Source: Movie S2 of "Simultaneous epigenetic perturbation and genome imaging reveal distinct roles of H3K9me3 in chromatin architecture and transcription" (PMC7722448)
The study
The authors built a CRISPR system (EpiGo-KRAB) intended to place the histone mark H3K9me3 on a chosen set of genomic repeats while imaging those repeats in living human U2OS (osteosarcoma) cells. The target, C19Q, has 836 CRISPR sites over about 17 Mb of the long arm of chromosome 19.

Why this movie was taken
It records short-term movement of C19Q in cells expressing dCas9-KRAB; a companion movie shows control cells with dCas9 lacking KRAB. C19Q is green (PCP-GFP bound to the guide RNA); the heterochromatin protein HP1α, tagged at its own gene with HaloTag (JF549 dye), is magenta. Live imaging at 37 °C, one frame per 100 ms for 30 s (printed clock 00:00 to 00:30); locus positions were corrected for possible stage movement. Single panel; scale bar 5 µm. A white box outlines a small area around a spot; the caption mentions a 50 × 50 pixel crop, but this file shows a wider field, and the box probably marks that crop (not stated).

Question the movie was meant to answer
How does the labelled C19Q signal behave over 30 s in these cells, and where does it lie relative to HP1α?

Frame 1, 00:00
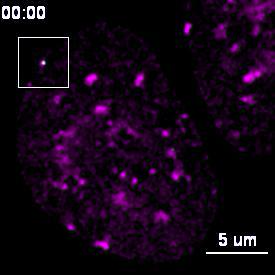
In these U2OS nuclei, dCas9-KRAB is guided to 836 sites spread over about 17 Mb of chromosome 19, and PCP-GFP on the guide RNA reports where that chromatin lies. From other work, KRAB recruits KAP1 (TRIM28), which brings the methyltransferase SETDB1 to deposit H3K9me3. HP1α binds that mark through its chromodomain and dimerises, so it can bridge nucleosomes while individual molecules exchange within seconds. Thirty seconds is too short to follow the mark being built; the movie instead probes how already targeted chromatin moves, and whether it keeps company with HP1α.

HP1α is concentrated in many foci of varied size over a weaker nucleoplasmic pool, both in the main nucleus and in its neighbour, as expected for endogenous heterochromatin. The boxed C19Q signal is one compact spot, roughly 0.5 µm or less, at the nuclear margin and away from the largest HP1α foci. Its near-white centre means GFP and HP1α signals coincide there to within optical resolution, which does not prove molecular contact. So many dispersed sites probably sit close together, but one frame cannot show that KRAB caused this; that needs the control lacking KRAB. A faint pale point on an HP1α focus across the nucleus might be another C19Q copy, though it is too weak to call.

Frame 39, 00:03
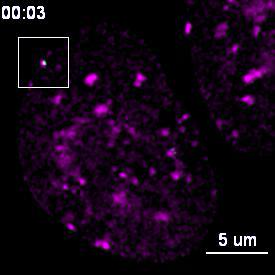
Over these three seconds the C19Q chromatin stays compact and almost stationary: it shifts by only about 0.05 µm, without splitting or spreading. HP1α stays with it at undiminished brightness, overlapping the GFP and reaching about 0.2 µm to one side, as it has since the first second. That steady shoulder could be HP1α-bound chromatin next to the labelled sites, or a small misalignment between the channels. Little motion is what a condensed, HP1α-bridged domain would give, but anchoring at the nuclear margin could also restrain it, and much chromatin moves only this far in seconds anyway.

The larger HP1α foci also hold their places, while the weak nucleoplasmic texture changes from frame to frame, too noisy to read as molecular exchange. On the HP1α focus across the nucleus, weak GFP has returned in nearly every frame since about two seconds, as one or two small points along its outer flank. Other HP1α foci carry no comparable GFP, which makes a second C19Q copy, perhaps partly out of focus, more plausible.

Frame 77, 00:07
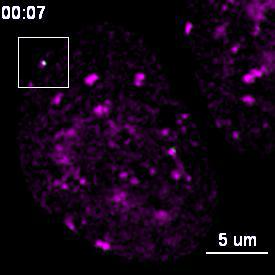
The boxed C19Q chromatin is still held in place: after another four seconds it remains one compact spot, still only about 0.05 µm from where it began. A displacement that has not grown since three seconds suggests constrained rather than free motion, as expected for a chromatin segment tethered by its polymer neighbours, although seven seconds is a short record. HP1α bridging or attachment at the nuclear margin could tighten that constraint, but this movie alone cannot separate them.

HP1α still overlaps the spot and extends to the same side, as bright as at the start, so the labelled chromatin has kept its HP1α company throughout.

Across the nucleus, GFP beside the same HP1α focus is now about twice as bright as in the first second and no longer disappears between frames, so a second C19Q copy is likely. The steady gain suggests a locus coming into focus; within seconds, new guide RNA binding is a less likely cause. Both visible copies thus lie with or next to HP1α. The larger HP1α foci keep their arrangement, so the heterochromatin is not visibly reorganising on this timescale.

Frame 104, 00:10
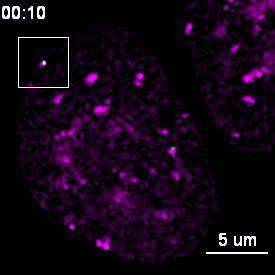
The boxed C19Q chromatin remains constrained: after ten seconds it is still one compact spot within about 0.1 µm of its starting place. HP1α still overlaps it strongly and extends to the same side as before; that constancy fits a real adjacency or a fixed offset between the two channels, not random noise.

The probable second C19Q copy is now more convincing, because its GFP has kept strengthening beside the same HP1α focus. One point now dominates, with a weaker tail along the flank of the focus, about 0.25 µm from the HP1α peak. Because the tail keeps its place over many frames, it probably belongs to the labelled chromatin, which may be extended along the edge of an HP1α domain rather than filling it, though this distance is near the resolution limit.

This copy, its HP1α focus and a neighbouring focus have also shifted by roughly 0.1 µm in a similar direction relative to the overall HP1α pattern. Nearby chromatin would move together like this if it is mechanically connected, although a change of focus could contribute. Neither copy visibly joins or leaves heterochromatin.

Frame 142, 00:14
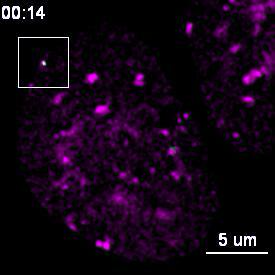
The C19Q chromatin is still constrained: at 14 s the boxed copy remains one compact spot, within about 0.1 µm of its starting place. Free diffusion would have spread its positions further over this time, so this strengthens the case for a tethered polymer segment, without saying whether HP1α, the nuclear margin or ordinary chromatin connectivity holds it.

HP1α still overlaps this copy. The shoulder to one side has weakened by about a quarter since ten seconds but has not changed direction. At the probable second copy, GFP still lies about 0.25 µm from the HP1α peak on the same flank; it looks broader at this moment, and its mean position has not moved. Both copies still accompany HP1α, within optical resolution.

The small HP1α foci in the nuclear interior keep their positions, but several are now a tenth to a third dimmer than at the start. Fluorescence over the whole nucleus has hardly changed, so bleaching does not explain this; a slight change in which depth of the nucleus is in focus is the simplest reading. In other work HP1 exchanges within seconds inside stable domains (PMC7932698), so real HP1α loss remains possible.

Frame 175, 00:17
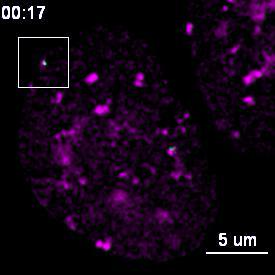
The C19Q chromatin remains constrained past the halfway point of the recording: the boxed copy is still one compact spot within about 0.1 µm of its starting place, so whatever restrains it has not visibly relaxed. Its GFP and its HP1α have, however, both begun to dim since about 14 s, each by roughly a sixth to a fifth of the starting signal. A parallel fall in two different labels fits the locus leaving best focus better than loss of either protein.

The probable second copy, in contrast, holds its brightness and still borders its HP1α focus on the same flank, about 0.25 µm from the HP1α peak. At the boxed copy HP1α overlaps GFP and also extends to broadly the same side. A shared offset could be channel misregistration, so this pairing does not establish that C19Q sits on the surface of HP1α domains; it does support both copies staying close to HP1α.

The nucleoplasmic HP1α texture fluctuates, but the brightest foci hold their arrangement, with no visible fusion or dispersal.

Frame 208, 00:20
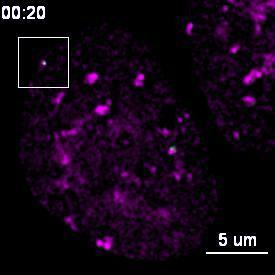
The C19Q chromatin shows no visible loosening at 20 s: the boxed copy is still one compact spot within about 0.1 µm of its starting place. The probable second copy still borders the same side of its HP1α focus. The copies lie about 12.4 µm apart, about 0.1 µm closer than at three seconds, a measure that stage correction cannot alter, so the apparent stillness is unlikely to be an artefact of that correction. Because they occupy different surroundings, at the nuclear margin and beside a bright HP1α focus, the restraint probably does not depend on one special location. Whether KRAB adds to ordinary polymer tethering still needs the control.

The second copy's GFP has brightened again while the boxed copy's GFP and HP1α have lost more than a quarter of their starting signal. HP1α foci change in both directions too: several interior foci keep fading, a focus near the opposite side of the nucleus has brightened, and an elongated focus at the nuclear margin shifts its brighter end by about 0.5 µm. Opposite changes in different places are what a slow axial shift or tilt of the nucleus would give; they do not show net growth or loss of heterochromatin.

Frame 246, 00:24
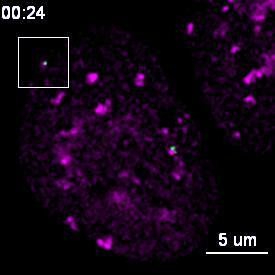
The C19Q chromatin remains constrained at 24 s. The boxed copy is still a single compact spot; it now lies about 0.13 µm from its starting place, but the HP1α pattern in this nucleus and the neighbouring nucleus have both drifted about 0.1 µm in nearly the same direction, so little of that is the locus's own movement. The copies stay about 12.4 µm apart.

The second copy's GFP has become distinctly brighter since 20 s and stays on the same outer flank of its HP1α focus, about 0.25 µm from the HP1α peak. This persistence makes a real second C19Q copy the best reading, though an identity check is not available here. The boxed copy has meanwhile lost over a third of its starting GFP, and its HP1α has dimmed with it while still overlapping. Since the two copies change in opposite directions, bleaching or guide-RNA turnover alone cannot explain both; a slow change of focal depth can.

HP1α foci show the same split: several in the nuclear interior have faded steadily to about half their starting contrast, while a few near the nuclear margin have nearly doubled.

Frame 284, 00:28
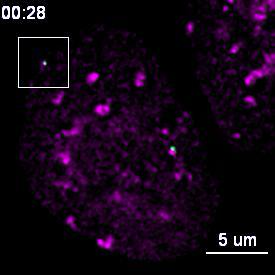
The C19Q chromatin is still constrained near the end of the recording. The boxed copy remains a single compact spot about 0.12 µm from its starting place, most of it shared with the drift of both nuclei, and its separation from the second copy is still about 12.4 µm. Over 28 s, neither copy visibly disperses or changes its HP1α neighbourhood.

The second copy's GFP is now a compact point about four times as bright at its peak as in the first second, with its tail along the flank much weaker in proportion, and still about 0.25 µm from the peak of the same HP1α focus. It climbed gradually and has been nearly level since about 22 s. The boxed copy has stayed near its dimmer level since 24 s. A slow axial movement that brings one locus into focus as the other leaves it fits better than new guide RNA or PCP-GFP binding at one copy only.

The brightest HP1α foci keep their places, but the interior foci that faded have not recovered. With so little change in fluorescence over the whole nucleus, I read this as defocus rather than bleaching, while local HP1α loss cannot be excluded. Whether KRAB contributes to the constraint or to the HP1α proximity still depends on the control.

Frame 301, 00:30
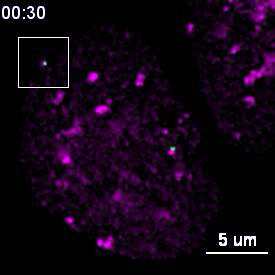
The C19Q chromatin ends the 30 s nearly where it began. The boxed copy is still one compact spot, about 0.12 µm from its starting place, of which most is drift shared with both nuclei. The probable second copy remains 12.4 µm away on the same flank of its HP1α focus, and its GFP keeps the high level reached several seconds earlier; the small dip since 28 s is within frame-to-frame scatter.

At both copies HP1α extends to broadly the same side of GFP, by about 0.2–0.25 µm, though not in exactly the same direction. A channel offset of that size could therefore account for much of the separation, in which case both copies would overlap HP1α more closely than they appear to.

The brightest HP1α foci persist, while the interior foci that had faded stay dim. Overall, both copies behave like tethered chromatin staying beside or overlapping HP1α, with no visible joining, leaving or compaction of the boxed copy. This fits HP1α-bridged heterochromatin, but whether KRAB causes the proximity or constraint requires the control, and more cells.

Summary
In these U2OS nuclei, guide RNA carrying PCP-GFP reports C19Q chromatin. From other work, KRAB recruits KAP1, which brings SETDB1 and HP1 (PMC2832679), and HP1 molecules exchange within seconds inside stable domains (PMC7932698). None of those steps is visible in 30 s.

The boxed C19Q spot stays single and compact near the apparent nuclear margin. It ends about 0.12 µm from its start, but both nuclei drift about 0.1 µm in nearly the same direction, which leaves roughly 0.05–0.1 µm of its own. HP1α overlaps it throughout. Its GFP and HP1α hold steady until about 14 s, then fall together by over a third by 24 s. A probable second copy, faint at the start, brightens about fourfold at its peak and levels off by about 22 s, beside an HP1α focus.

The brightest HP1α foci persist. About half of the others measured, mostly interior, fade progressively, while a few at the margin and the focus beside the second copy brighten. HP1α signal over the whole nucleus falls only about 5%. These opposite trends fit a slow axial shift or tilt better than bleaching; local HP1α loss is not excluded.

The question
The movie answers this partly. The boxed C19Q signal moves very little, without splitting or spreading (00:00, 00:07, 00:17, 00:24, 00:30). Its mean squared displacement is about 0.001 µm² over 1 s and still below 0.007 µm² over 20 s, much of it drift, which supports constrained motion. The copies stay 12.4–12.6 µm apart; the small shortening comes mostly from the second copy's apparent position as it brightens.

HP1α overlaps the boxed copy and extends about 0.2 µm to one side. The second copy borders a brighter focus, about 0.25 µm from its peak. C19Q therefore lies with or next to HP1α, within optical limits.

In the companion nucleus without KRAB, the boxed C19Q appears as six or seven GFP spots spread over about 2 µm, mostly beside rather than on HP1α, and the spots followed move several times further over 1 s. That contrast fits KRAB causing compaction, HP1α association and slower motion, but one nucleus of each kind cannot establish it.

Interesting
1. The boxed spot is only about 0.3 µm wide at half height. Packing 17 Mb even into a 0.5 µm sphere would need nearly solid nucleosomes, so GFP probably marks a dense subset of sites, which qualifies my first note. I am fairly confident, though its depth is unknown and image processing may sharpen it. Super-resolution imaging with DNA FISH across the whole region would test it.

2. The second copy first appears as weak points about 0.3 µm apart along the flank of its HP1α focus; later one compact point dominates and the tail becomes relatively weak. Labelled chromatin may extend along an HP1α domain, or separate clusters may pass through focus. Confidence is low to moderate. Both copies have HP1α to broadly the same side of GFP, so a channel offset could hide closer overlap. Bead-calibrated 3D imaging and chromosome 19 FISH would test it.

3. One elongated HP1α focus becomes clearly two-lobed by 7 s, another at the nuclear margin has two lobes from the start, and a third switches its brighter end between about 14 and 20 s. HP1α domains may deform, or focal shift may reveal different parts of fixed domains. The simultaneous brightening and fading elsewhere favours focal shift. Fast 3D imaging with a DNA or lamin reference would distinguish these.

